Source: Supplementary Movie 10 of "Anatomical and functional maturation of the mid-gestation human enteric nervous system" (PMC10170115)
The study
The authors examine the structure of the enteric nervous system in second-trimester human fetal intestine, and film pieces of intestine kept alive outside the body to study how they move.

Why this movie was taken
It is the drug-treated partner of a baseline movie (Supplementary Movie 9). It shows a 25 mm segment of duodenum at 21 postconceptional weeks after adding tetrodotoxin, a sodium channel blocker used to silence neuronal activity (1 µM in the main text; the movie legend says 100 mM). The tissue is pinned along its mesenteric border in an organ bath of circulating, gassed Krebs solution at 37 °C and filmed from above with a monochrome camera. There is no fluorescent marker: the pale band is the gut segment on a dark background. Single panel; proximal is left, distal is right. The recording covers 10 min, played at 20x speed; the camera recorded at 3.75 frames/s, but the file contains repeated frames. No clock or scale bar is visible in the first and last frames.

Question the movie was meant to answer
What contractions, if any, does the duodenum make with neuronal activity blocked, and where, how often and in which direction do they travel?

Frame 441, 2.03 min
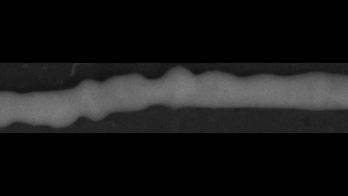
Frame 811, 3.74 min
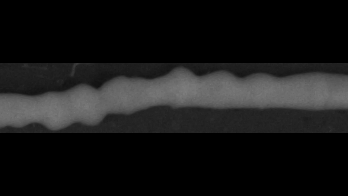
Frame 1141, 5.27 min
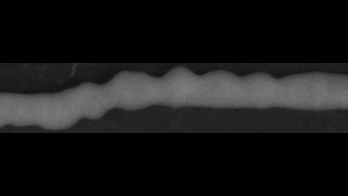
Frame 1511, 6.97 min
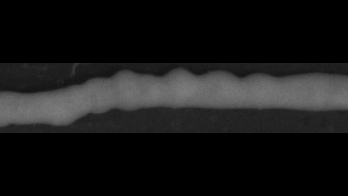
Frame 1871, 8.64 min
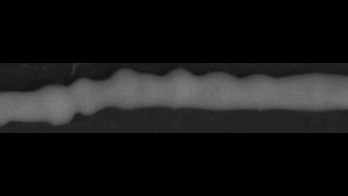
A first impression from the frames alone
Contracting sites drop out one by one within two minutes while proximal muscle keeps time. Seen (earlier width tracking): the cleft between the second and third bulges stops near 4.8 min, the cleft between the tall bulges near 5.6, the shoulder ring near 5.9, the ring beside the tallest bulge near 6.3 and the farthest distal ring near 6.4. The proximal rings continue at about 15 s. The order is not a simple front: the most distal site outlasts its neighbours, and depth falls before some sites stop while others hold their interval. Inference: amplitude falling without slowing suggests that the pacemaker signal may persist while muscle no longer reaches contraction threshold, rather than the clock itself stopping. Spontaneous drift, gradual drug action, filling and rundown remain possible.

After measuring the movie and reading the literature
Fetal gut rings fade without slowing, before restarting
In one piece of 21-week human fetal duodenum treated with a nerve blocker, ring contractions in the middle and distal gut dropped out site by site without their final beats slowing, and a faint rhythm at half their interval continued in the distal wall; sites also dropped out before the drug, so the drug is not shown to be the cause.

The test that would settle the cause, a vehicle recording, does not exist, and nothing electrical was recorded. What follows is one movie of one segment.

A 21-week human fetal duodenum in tetrodotoxin begins covered with rhythmic rings. Between 4.8 and 6.7 min the rings in its middle and distal parts stop. All five sites named by the first reader stop close to the stated times. Depth falls beforehand at four of five; the fifth stops abruptly. At the three sites where a trend could be measured, the last intervals hold near 14.4 s. The other two are irregular. Four of five later pulse again, so this is a pause rather than an end, and the proximal gut also weakens in the last minute.

Does a clock continue? In two of two distal strips a faint 7.2 s pulsation, half the ring interval, outlasts the rings. It differs in period and drifts in phase from the active proximal rings, weakens toward the right edge, and has no strong match in the background. In the middle gut the residual cannot be separated from proximal pulsation, folding at the ring interval shows no convincing hidden beat, and restarts do not significantly keep the old phase at any of four sites. The persisting clock is therefore supported for the distal gut only. That muscle falls below threshold is inferred.

A further step was visible on rechecking. Early in the movie one distal site beats at about 7.2 s, later at 14.4 s, then stops. Before the drug, a site in the same segment goes from 6.4 to 12.8 s and stops at 2.34 min. Exact halving suggests skipped beats on a steady rhythm, but it also means that contraction rate can fall before a stop, against the simple statement that it never slows. Jejunum at this age keeps the fast period, so this is not general.

The drug link is not supported: two of five other movies show dropout, both drug-free. Spontaneous waning, filling or rundown would suffice.

The paper's figures show 150 s of continuous activity under tetrodotoxin and plot frequency; none of the text, figures or supplements examined reports the shutdown. Nearest known is the drift and disappearance of contraction origins in chick with or without tetrodotoxin, and subthreshold slow waves are established in adult gut. What remains new is a human fetal case. Calcium imaging of pacemaker cells and muscle through a spontaneous stop, with vehicle, would decide it.

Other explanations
1. Clock slowing: final intervals at 3 of 3 sites tested do not lengthen, but beats halve earlier at x275 here and before the stop in Movie 9. Exact halving favours skipped beats over gradual slowing; a real clock change is not excluded. About 0.2.
2. Residual is passive pressure from proximal rings: probable for part of the mid-gut (15.3 s component); disfavoured for x260-320 by period and phase. In Movie 9 it cannot be ruled out (distal 6.44, proximal 6.36 s). About 0.2 for the distal gut.
3. TTX effect building up: same segment loses a site before the drug; at 14 PCW under TTX activity rises. About 0.1.
4. Ordinary waxing, waning and drift of myogenic sites: fits 4 of 5 sites restarting, migration, and drug-free dropout. About 0.6; compatible with the best explanation.
5. Rundown or filling: resting width rises (x220-260 32.8 to 34.5 px, x260-300 32.3 to 33.5) and proximal activity also falls late. Cause or consequence cannot be told. About 0.25, may coexist with 4.
6. Tracking, focus or frame artefact: visible in raw frames and edge maps. Under 0.03.

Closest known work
NEAREST: PMC9465477 (opened), embryonic chick: wave origins drift and can disappear, before and after TTX, as natural evolution of a myogenic system. Left as new: fading depth at fixed final interval and a surviving half-interval distal rhythm, in one human fetal segment.
PMC3989585 (opened): slow waves need to be brought above threshold to contract muscle; waxing and waning can occur under nerve block. This already states the mechanism inferred here, in adult gut.
PMC11903454 (passages opened): chick caecum regions hold a latent rhythm suppressed in the intact gut. Same: rhythm without visible spontaneous contraction; differs: revealed by cutting, passing waves suppress it.
PMC7494877 (passages opened): contraction amplitude wanes at frequency steps with interval modulation and dislocations; a possible alternative frame for our proximal 15.3 / distal 14.4 s difference.
PMC8874353 (passages opened): TTX redistributes wave origins in chick jejunum.
PMC7817771 (passages opened): TTX gives more or less uninterrupted contractions in mouse, unlike the silence here.
PMC11363105 (passages opened): TTX leaves one rhythm in E18.5 mouse duodenum.

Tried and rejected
Withdrawn: restart on the old phase as evidence (0 of 4 sites significant; x157 returns 0.29 cycle off; on a 7.2 s clock p 0.17-0.83). Withdrawn: rings beat on every second beat as a general rule; early distal strips here, Movie 9 at first and Movie 3 beat at the fast period. Alternating neighbours (x205 about 0.43 cycle from x277) is kept as a description only, since passive bulging next to a ring also gives opposite phase (x257).
Other results against: silent gaps folded at 14.4 s, x277 0.06 px with null maximum 0.06, x205 0.04 against 0.04-0.05; x238 0.06 against 0.04 and x157 0.08 against 0.04 exceed the null, but proximal leakage can explain this. Direct peak-picking of the distal residual gave irregular intervals, 5.5-29.9 s. Distal phase at 7.2 s moved about 0.3 cycle over the first 6 min. The proximal end x0-20 also gave 7.26 s, so period is not a clean proximal-distal label there. Mid-gut and Movie 9 could not be separated from proximal pulsation. Background peaks in Movie 9 include a 6.06 s one, close to but not at 6.42 s.
Methods fixed: tracker threshold fault at x70-80 and failed thresholds in Movies 5, 6, 8, corrected in checks.

